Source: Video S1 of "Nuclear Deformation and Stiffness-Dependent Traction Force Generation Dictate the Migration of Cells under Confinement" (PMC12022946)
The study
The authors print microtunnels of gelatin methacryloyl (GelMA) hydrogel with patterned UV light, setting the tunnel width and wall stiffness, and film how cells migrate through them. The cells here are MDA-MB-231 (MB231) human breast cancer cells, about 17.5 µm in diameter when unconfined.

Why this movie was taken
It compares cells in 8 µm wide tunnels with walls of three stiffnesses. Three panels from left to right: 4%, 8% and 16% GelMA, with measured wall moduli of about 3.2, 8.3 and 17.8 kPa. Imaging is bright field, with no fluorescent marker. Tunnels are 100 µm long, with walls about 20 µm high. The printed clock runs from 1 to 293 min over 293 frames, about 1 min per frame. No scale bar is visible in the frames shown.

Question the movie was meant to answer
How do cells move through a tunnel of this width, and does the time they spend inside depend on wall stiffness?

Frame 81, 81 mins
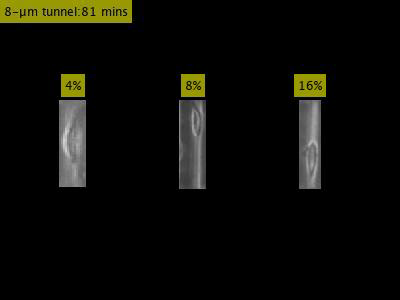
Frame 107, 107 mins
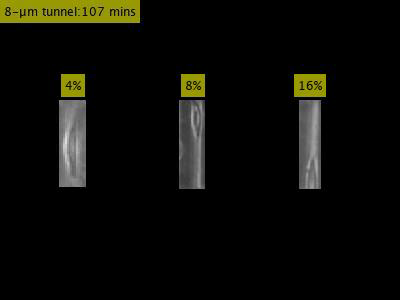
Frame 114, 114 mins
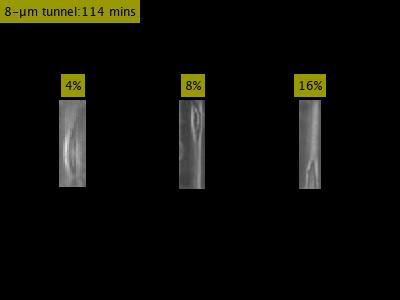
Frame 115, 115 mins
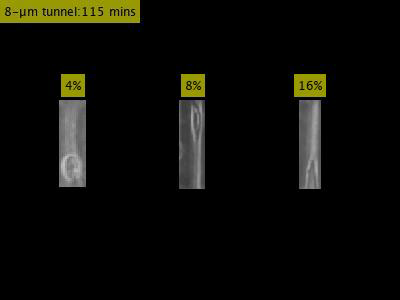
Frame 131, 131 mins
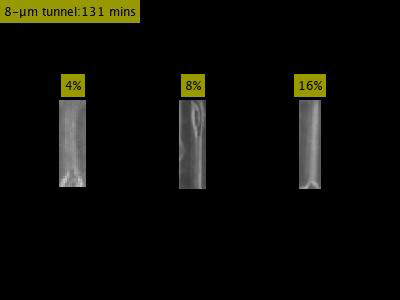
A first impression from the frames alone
Long lens-shaped cell becomes a rounded oval within one frame as the channel lines straighten. Seen: at 114 min a long bulge with a curved taper; at 115 min a textured oval about 20-25 µm across near the exit, with straight channel lines behind it. The rear boundary moves ~20-30 µm while the front stays near its place. Inference: stored tension in the cell, in the bowed soft wall, or both is released at once; the wall itself may help expel the cell. The oval is far wider than 8 µm, so the cell may also have popped out of the slit. A skipped interval in the clip could mimic the jump.

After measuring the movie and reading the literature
Stretched cancer cell snaps round in soft tunnel
In the softest gel tunnels, the one breast cancer cell shown in each of two movies stretched slowly, then its tail let go and the cell shortened and rounded within one minute while the tunnel behind it returned to its empty appearance.

What drives the snap is untested: there are no beads, no adhesion or myosin marker, no raw time stamps, and only one cell per condition. What is seen is firm. In the softest tunnel a breast cancer cell is stretched for about an hour with its tail nearly fixed, then shortens abruptly. The tail stays near the same row until minute 113 while the cell lengthens to 61 pixels; between minutes 114 and 115 it jumps 21 to 26 pixels and the cell is 32 pixels long. The step is more than twice any other change in the panel. The tunnel behind it regains its empty look at once (correlation 0.44 to 0.98), and the cell creeps on for minutes.

A cut in the clip was the main worry, since the panels were trimmed and padded separately. Against it, an ordered slow tail follows the jump, and the 4% panel of the second MB231 movie does the same at minutes 29 to 30. So 2 of 2 soft-tunnel MB231 cells snap; the one endothelial cell, filmed at five-minute intervals, does not. Focus and drift do not explain the step.

The best account is release of the rear of a stretched cell, with elastic shortening. The first reader's stored tension is plausible, but whether cell or wall holds it cannot be told. A soft wall would close passively once the cell leaves. The released cell is wider and brighter-edged, as at entry, so it may have partly risen out of the slit.

I tested whether stiffness sets the size of the release, and the result went against it. One 16% cell slips in steps of at most 12 pixels a minute, but the other speeds up to 11 to 21 pixels a minute over its last five frames. What remains for soft walls is only that the jump is isolated, in two cells. The gels also differ in gelatin content, 12% in the soft and none in the stiff, so adhesion and stiffness are mixed. The 8% panels could not be scored reliably.

The paper uses these movies for dwell times and models mean speed; its text to the Conclusions, Figures 1-5 and Figures S1-S2 show no snap. The kind of event is known: slingshot migration in deformable fibres is nearest, with nuclear recoil after pores, elastic release in compliant channels and stick-slip on lanes. The new part is the setting. Beads in the gel, second-scale z-stacks and blebbistatin would separate wall from cell.

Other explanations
(1) Cut or skipped frames. For: separately edited, padded clips; raw time stamps unavailable. Against: printed clock runs on, an ordered creep follows at once, and a second 4% clip does the same. About 10%. (2) The cell rises partly out of the slit. For: after release it is wider (24 v 19 px), smaller in area, textured and bright-haloed, like the entering cell. Against: it keeps moving along the tunnel. Can accompany rear release; about 35% that it contributes. (3) Focus change: mean intensity flat, empty tunnel before and after alike. Under 3%. (4) Wall strain as the main driver (first reader's suggestion): not excluded, not shown; about 20%. (5) Death or mitotic rounding: the cell moves on. Under 5%. (6) Adhesion chemistry instead of softness: the 4% gel holds 12% gelatin and the 16% gel none (Table S1), and 4% gel lost 25% of its weight, so any stiffness comparison is confounded.

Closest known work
Nearest: PMC6414652 (opened, passages), slingshot migration: cells in deformable fibre matrices stretch the matrix, then apparent rear adhesion failure gives sudden recoil and translocation; contractility needed; optimum at intermediate stiffness; MDA-MB-231 among the cell types. Same: slow load, rear failure, fast advance. Differs: aligned fibres with fiducials; here a confining gel tunnel with no fiducials. What is left as new: only the setting, seen in 2 cells. PMC6627020 (opened, passages): nuclear recoil and speed peaks on leaving pores, HT1080, collagen and PDMS. PMC11338266 (opened, passages): MDA-MB-231 in compliant hydrogel channels, acceleration read as elastic release of nuclear tension, wall bead displacements; walls non-adhesive. PMC11062138 (opened, passages): MDA-MB-231 on 1D lanes, oscillating rear and stick-slip friction; no side walls. PMC12675006 (opened, passages): hydrogel microchannels; no recoil in passages returned.

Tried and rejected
Claim that soft walls give one large snap and stiff walls only small slips: tested in a check and dropped, because the S2 16% rear also moves up to 20 px in a minute while leaving. 8% panels: S2 8% rear tracker failed (results change with threshold), and the largest 8% frame differences mostly vanish after registration, so are mainly drift; the S1 8% cell moved and rounded over about 10 frames, not one (a check picture). Focus or brightness change and drift rejected. S1 16% low-threshold tracker failed, redone. S1 front motion not measurable. Search on MDA-MB-231 rear retraction returned mostly retracted papers.

